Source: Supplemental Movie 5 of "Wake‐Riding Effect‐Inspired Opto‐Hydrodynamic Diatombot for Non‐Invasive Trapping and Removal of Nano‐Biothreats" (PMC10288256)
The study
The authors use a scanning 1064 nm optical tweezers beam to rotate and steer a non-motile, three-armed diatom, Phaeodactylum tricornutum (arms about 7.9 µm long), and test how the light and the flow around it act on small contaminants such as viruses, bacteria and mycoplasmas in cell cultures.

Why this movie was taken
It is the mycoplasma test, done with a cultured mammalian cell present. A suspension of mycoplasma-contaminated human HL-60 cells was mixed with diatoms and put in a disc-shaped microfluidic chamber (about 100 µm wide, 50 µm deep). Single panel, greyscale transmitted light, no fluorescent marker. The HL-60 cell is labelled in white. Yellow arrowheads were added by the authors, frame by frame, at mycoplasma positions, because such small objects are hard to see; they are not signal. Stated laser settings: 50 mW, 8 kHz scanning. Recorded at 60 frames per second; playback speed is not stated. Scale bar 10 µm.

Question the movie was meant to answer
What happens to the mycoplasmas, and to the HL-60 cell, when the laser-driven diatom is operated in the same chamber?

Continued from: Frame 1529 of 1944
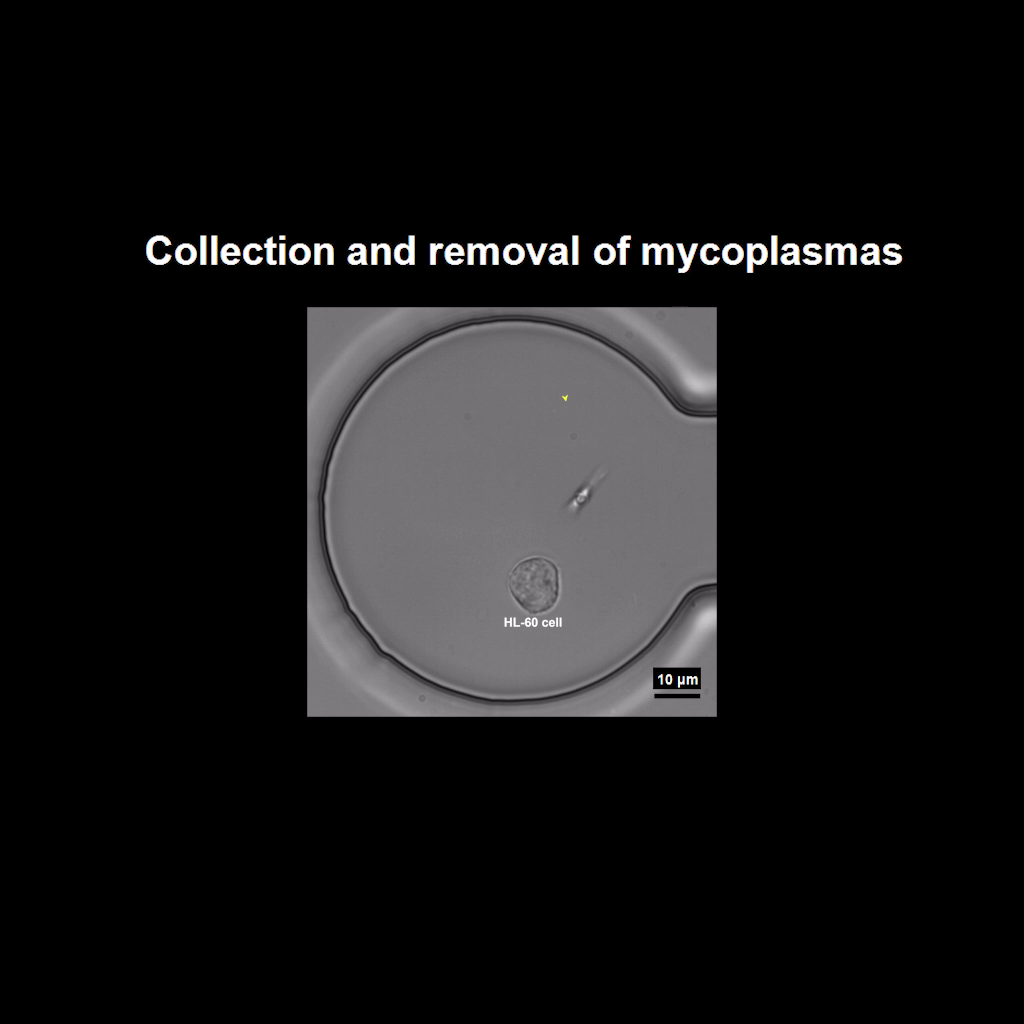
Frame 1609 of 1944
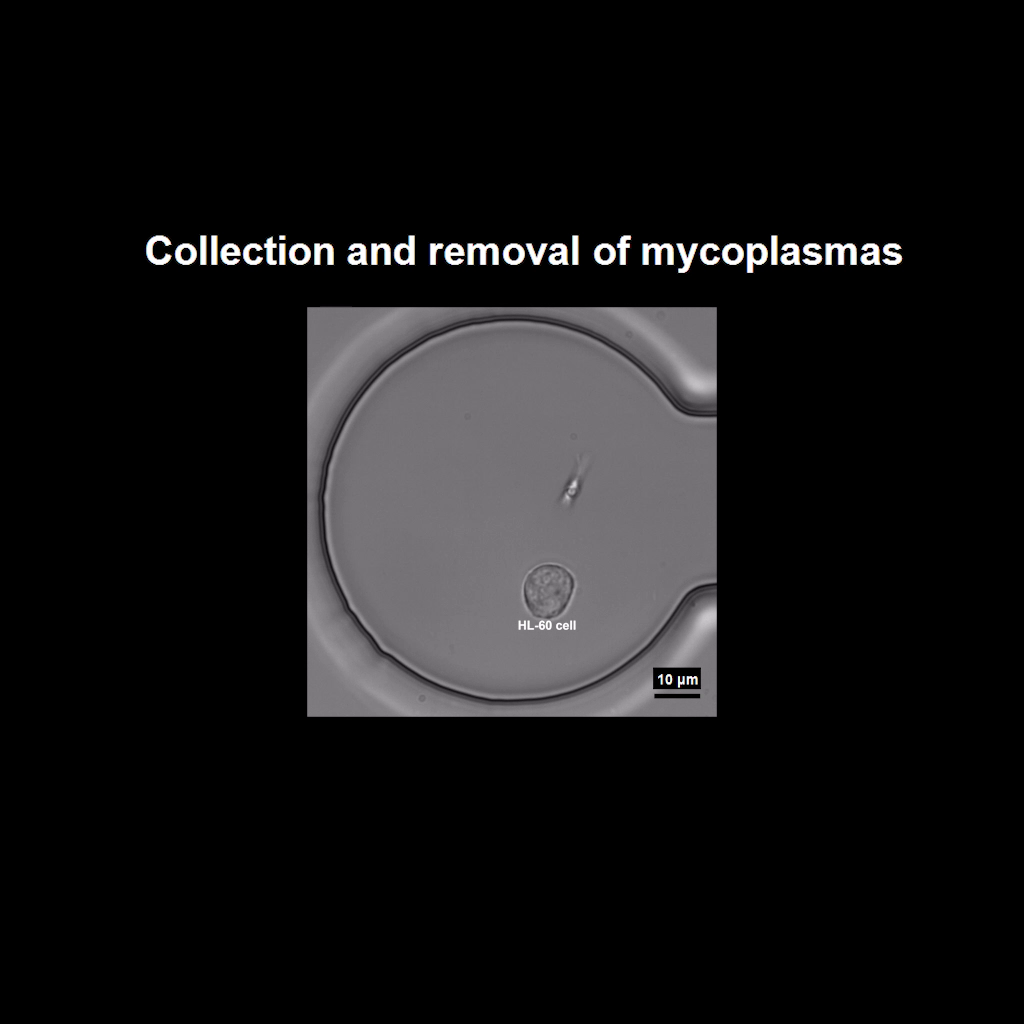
The circling diatom reaches the last marked mycoplasma, and none remains marked afterward. Its circuit moves from beside the opening toward the side across from the HL-60 cell. As it approaches, the bacterium's mark shifts about 6 µm toward the circuit and then holds still while the diatom laps nearby. Its mark disappears exactly when the diatom comes to lie on its site, within about 1 µm. This is among the clearest coincidences of diatom and loss in the movie, so capture is likely, although contact and depth are still not resolved.

The chamber therefore has no marked bacteria, which is weaker than being shown mycoplasma-free, and no cargo is visible on the arms or inside the circuit. The diatom keeps circling for about two more circuits without any new mark appearing.

The HL-60 cell drifts about 3 µm, mainly toward the opening, in the sense of the flow. It continues to turn slowly clockwise, about 20° here, and stays intact.

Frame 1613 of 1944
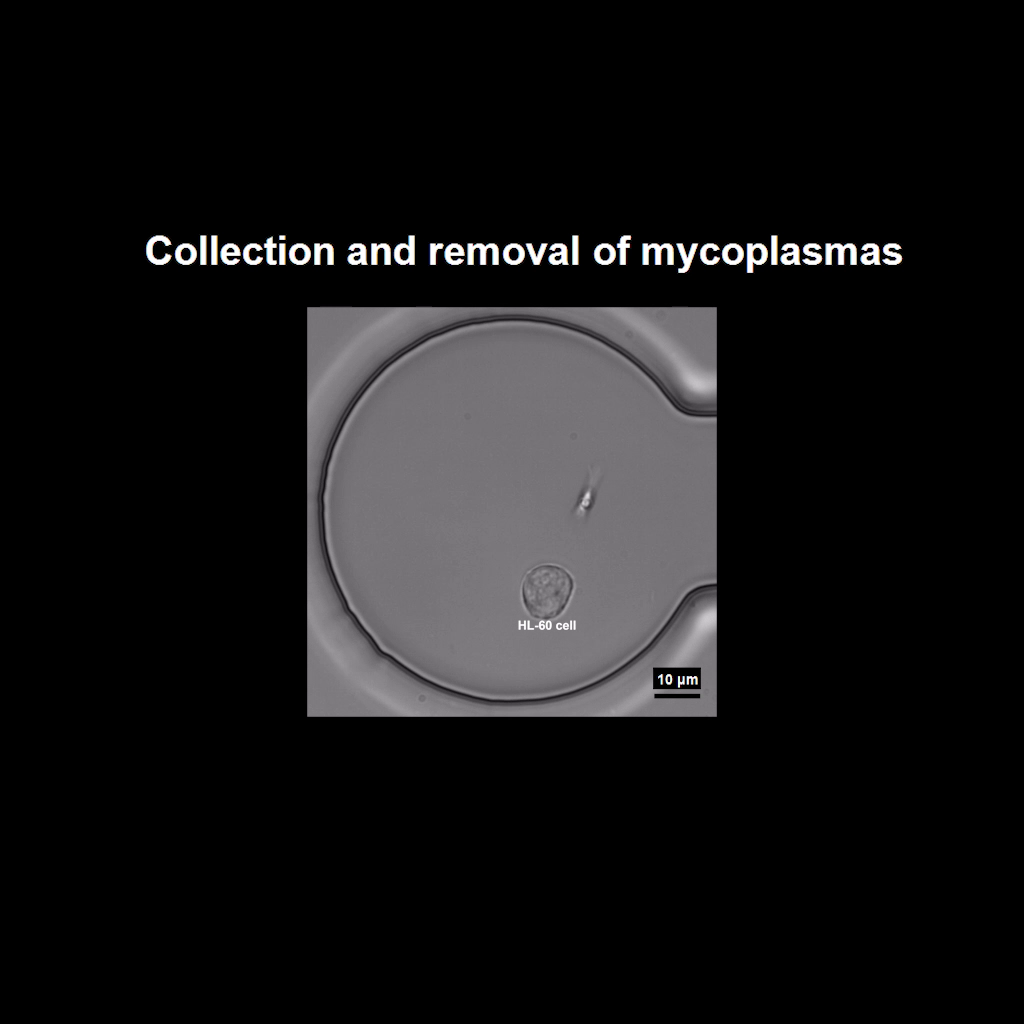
The diatom's circling is slowing or stopping now that the last marked mycoplasma has gone. It moves only about 4 µm toward the chamber opening and slightly nearer the HL-60 cell, about a third of its usual step over the same number of frames, with almost no change in tilt. No new mark appears and no cargo can be seen on the arms, so the move has no visible target. It may be the start of parking, though this short step does not show that.

The HL-60 cell shifts only about 0.3 µm, too little to test the flow. It keeps its shape and an unbroken outline; its granules look only slightly different, which a small change of focus could explain.

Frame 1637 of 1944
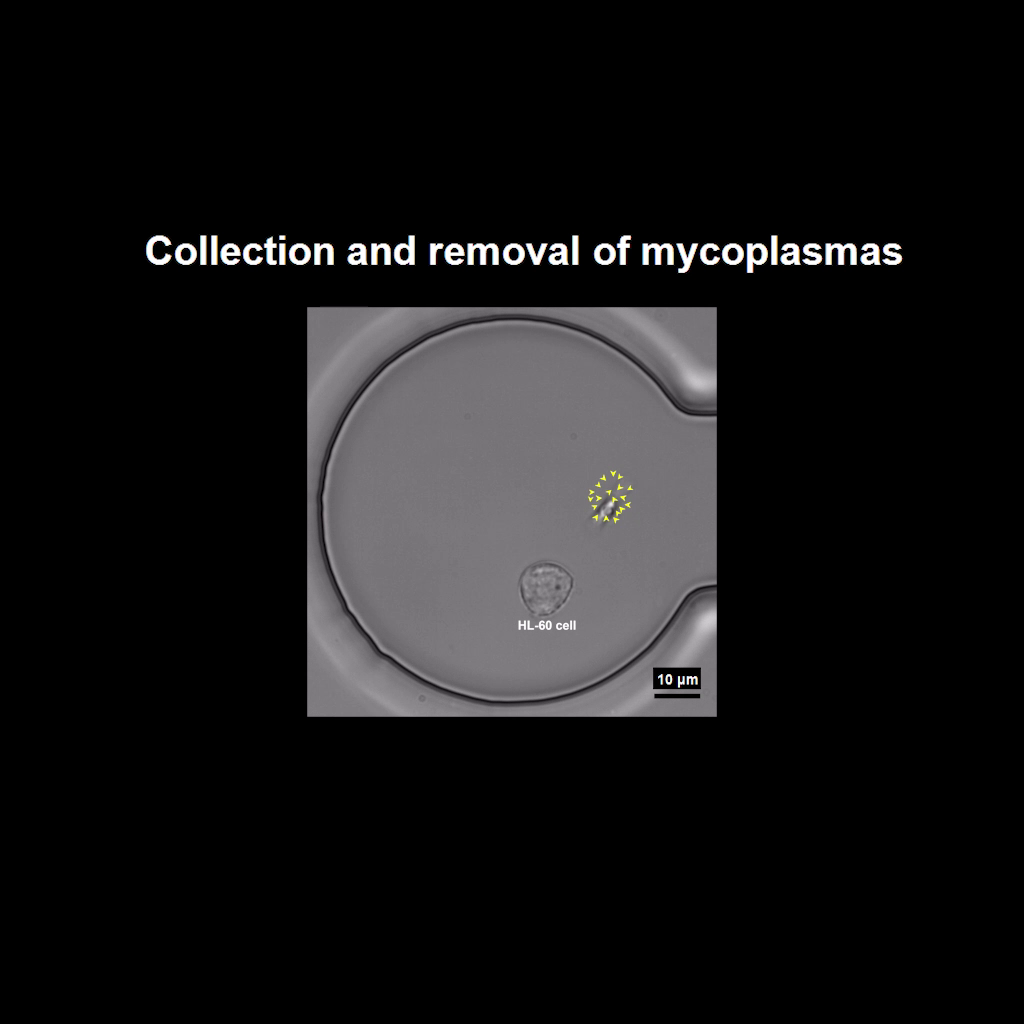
The diatom has stopped circling and now appears to hold the collected mycoplasmas as a compact group. Nineteen arrowheads appear together within roughly 10 µm of it, the same number first marked across the chamber. They were not captured all at once: the authors seem to have left captured bacteria unmarked until now. This supports many of the earlier losses as real captures, although the bacteria are barely resolved and no individual can be traced back.

Many marks lie beside the refractile body and between it and the faint arm region, not only along the arms. The bacteria are therefore probably held in the flow or light field around the diatom rather than all stuck to its wall.

The diatom first stays parked, then changes place by about 5 µm and tilt at the moment the marks appear. The HL-60 cell's granules and focus change abruptly at the same moment, so the footage was probably cut there and the gathering around the parked diatom is not seen. Everything then stays fixed, probably a held image for annotation. The HL-60 cell has shifted about 1 µm; its outline is intact and no mark lies on it.

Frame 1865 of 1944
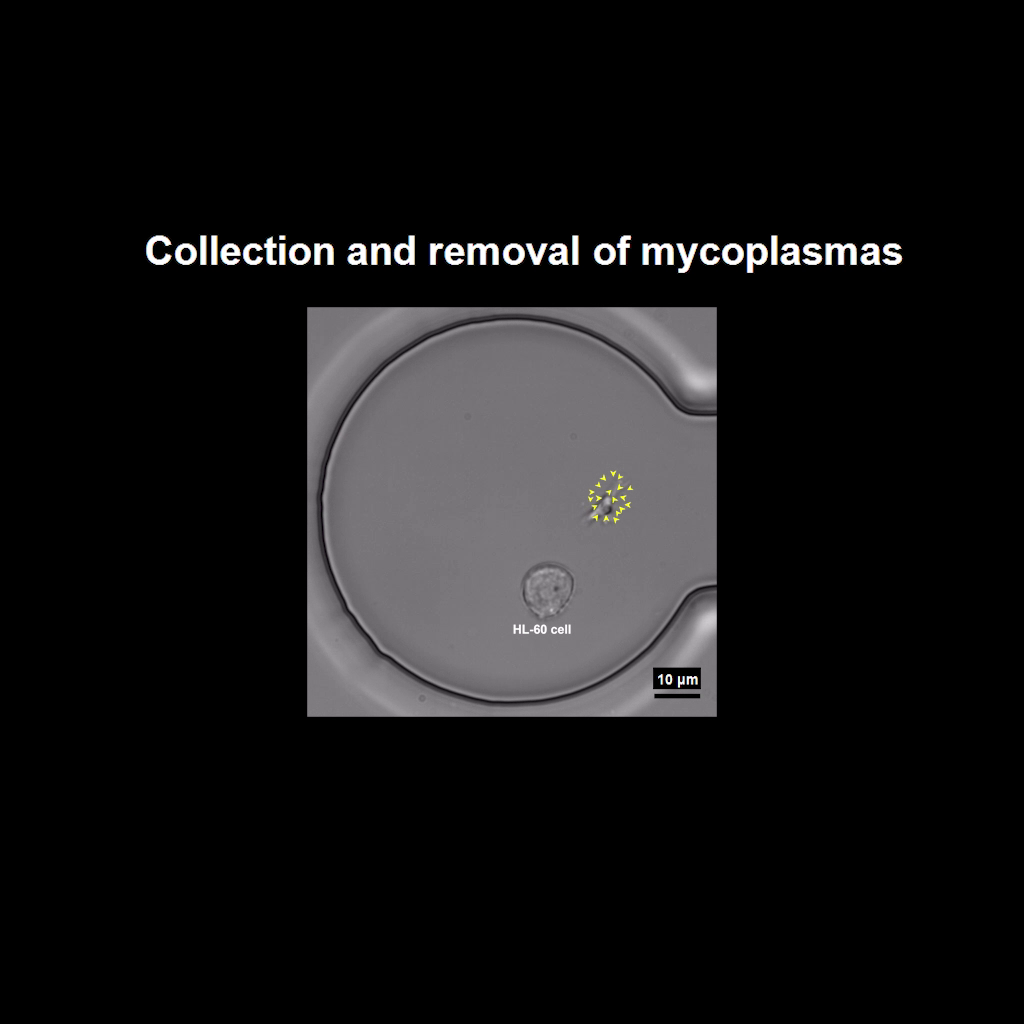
The laser now keeps the diatom parked instead of circling, and the diatom slowly tilts in place. Its image is unchanged at first, so the annotation hold continues briefly. Its bright and dark regions then rearrange gradually and a faint arm shows on the HL-60-facing side, while its centre moves well under 1 µm. The change runs mostly one way and never returns to the starting view, so it looks like slow reorientation rather than repeated turns.

All nineteen marks stay exactly where they were, even as the diatom's orientation changes. With the stirring circuit stopped, the trapping light around the diatom is the likelier hold on the bacteria, and none is seen shed into the chamber. However, fixed marks probably were not updated, so they cannot prove retention or show whether the bacteria circulate.

The HL-60 cell shifts only about 0.4 µm. That is far less than in earlier intervals, which supports the circling diatom's flow as the cause of most of its displacement, although slower playback here could contribute. Its granules rearrange slowly, probably from rolling or refocusing, and its outline is intact. Removal through the opening has not yet occurred.

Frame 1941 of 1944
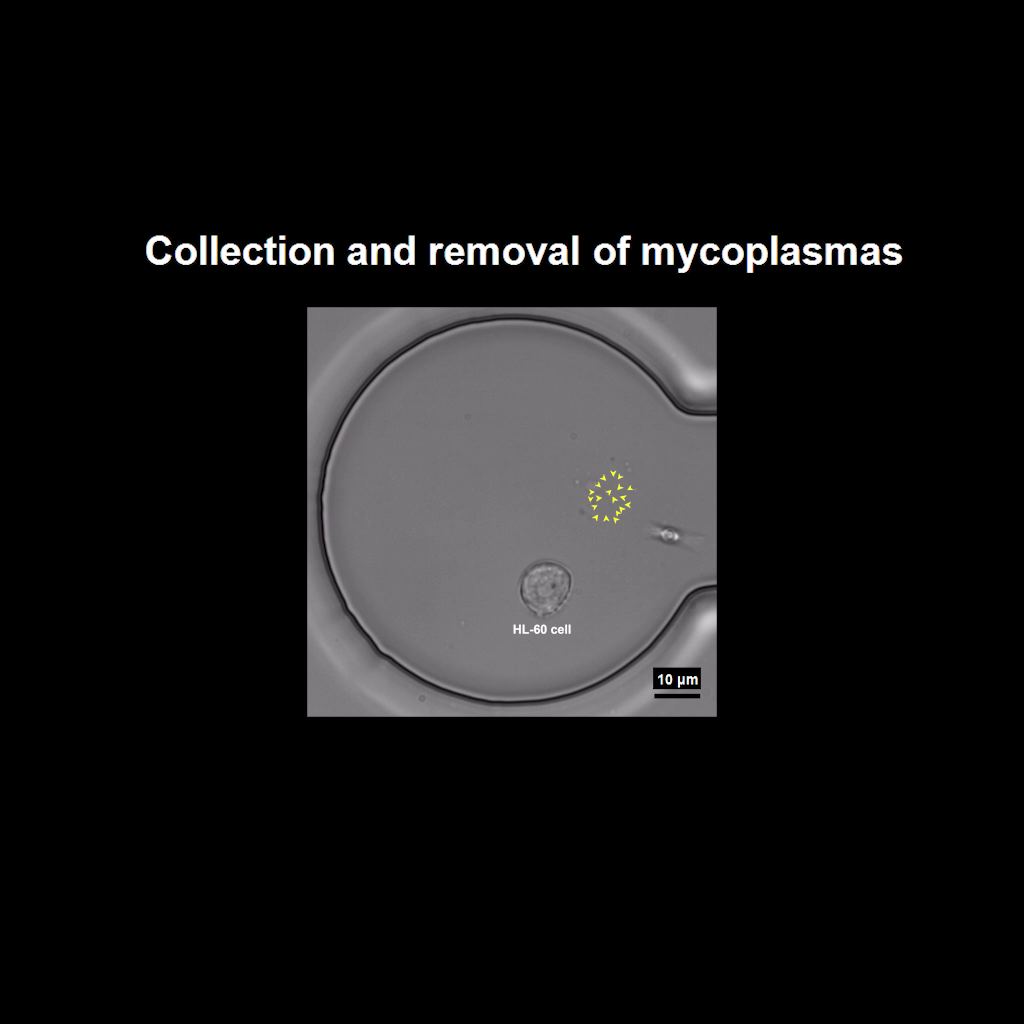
The diatom now leaves the collected mycoplasmas behind instead of carrying them off. The laser pulls it out of the group on the HL-60-facing side, takes it past the side away from that cell, then brings it around toward the opening, about 16 µm from where it was parked. This is a single slow clockwise arc outside the group, opposite to the collecting circuits. The arrowheads stay at the old site and probably were not updated, but several faint specks appear among and just outside them. These are probably released bacteria, and over the last frames some shift about 3–4 µm toward the opening, in the direction the diatom passed, by residual flow or diffusion. No comparable group travels with the diatom.

This suggests that the bacteria were held mainly by flow and light around the driven diatom, not stuck to its wall, so the group can be unloaded. The movie is nearly over, and neither diatom nor bacteria have passed through the opening: gathering and release near it are supported, complete removal is not shown.

The HL-60 cell moves under 1 µm and keeps its outline. That shows no gross damage, though viability was not tested here.

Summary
A scanning tweezers beam carries a non-motile diatom round a small circle in a chamber shared with an HL-60 cell and nineteen marked mycoplasmas (frame 125). From frame 153 the diatom runs counterclockwise circuits about 8.5 µm in radius, each about sixteen video frames, while the laser moves the circuit's centre round the chamber. The authors' separate rotation demonstration resolves the same counterclockwise circuit frame by frame, so "rotation" here means orbiting, with no spin about the diatom's own axis evident. Marked bacteria and the HL-60 cell drift mostly counterclockwise around the circuit, probably in fluid dragged by the diatom. Marks disappeared near the diatom: fourteen remained at 457, nine at 937, one at 1529 and none at 1573–1609. The flow both delivered bacteria and swept them past. Circling stopped at 1613. After a probable cut, nineteen marks surrounded the parked diatom (1625–1637), suggesting that most losses were captures, with captured bacteria left unmarked until then. The diatom stayed parked until about 1881, then left the group about 16 µm behind by 1941. The HL-60 cell was carried back and forth, ending 12–13 µm from its start, intact. Playback speed is unstated, so frame numbers do not give true durations.

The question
The movie answers partly. It supports gathering of dispersed mycoplasmas: marks fall from nineteen to none (125–1573) and nineteen reappear grouped at the diatom (1637–1865). There were about twenty-one losses, and all lie within about 9 µm of the diatom and 16 µm of the circuit's centre. The two excess losses match two marks that appeared afresh (765, 1517), as if two bacteria were shed and retaken. All this rests on the authors' arrowheads, because the bacteria are barely resolved. Removal is not shown: the group is left inside the chamber at 1941, and nothing passes the opening. The HL-60 cell is displaced and turned, without rupture or obvious blebbing. Viability, membrane integrity and mycoplasmas attached to the cell were not tested, and this movie has no laser-only or non-circling control.

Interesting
1. The collected bacteria seem to stay behind when the diatom leaves (1889–1941). Light or flow may hold them around the diatom rather than adhesion, or they may stick to one another or the floor. Confidence is moderate to low because the arrowheads did not move. Label the mycoplasmas with a DNA dye, then stop circling and trapping separately.

2. The HL-60 cell is carried with the circulation but turns slowly the opposite way, clockwise by very roughly 100–150° from 165 to 1621, and nearly stops when circling stops. I am fairly sure of flow-driven drift; the counter-turn could come from shear that weakens with distance. The cell also appears tapered from 1529, with a small irregularity on its wall-facing margin at 1941, which could reflect rolling, deformation or an active response, with low confidence. Image calcium, actin and a membrane-exclusion dye, and estimate shear with tracer beads.

3. Nearby bacteria meet different fates: some are lost at the diatom's track, one near the circuit's centre (385), while others lap the circuit or hold still. Depth, attachment or cell size could decide, but stepwise marking could mimic this. Confidence is low. Track labelled bacteria in three dimensions, comparing them with inert beads of matched size.

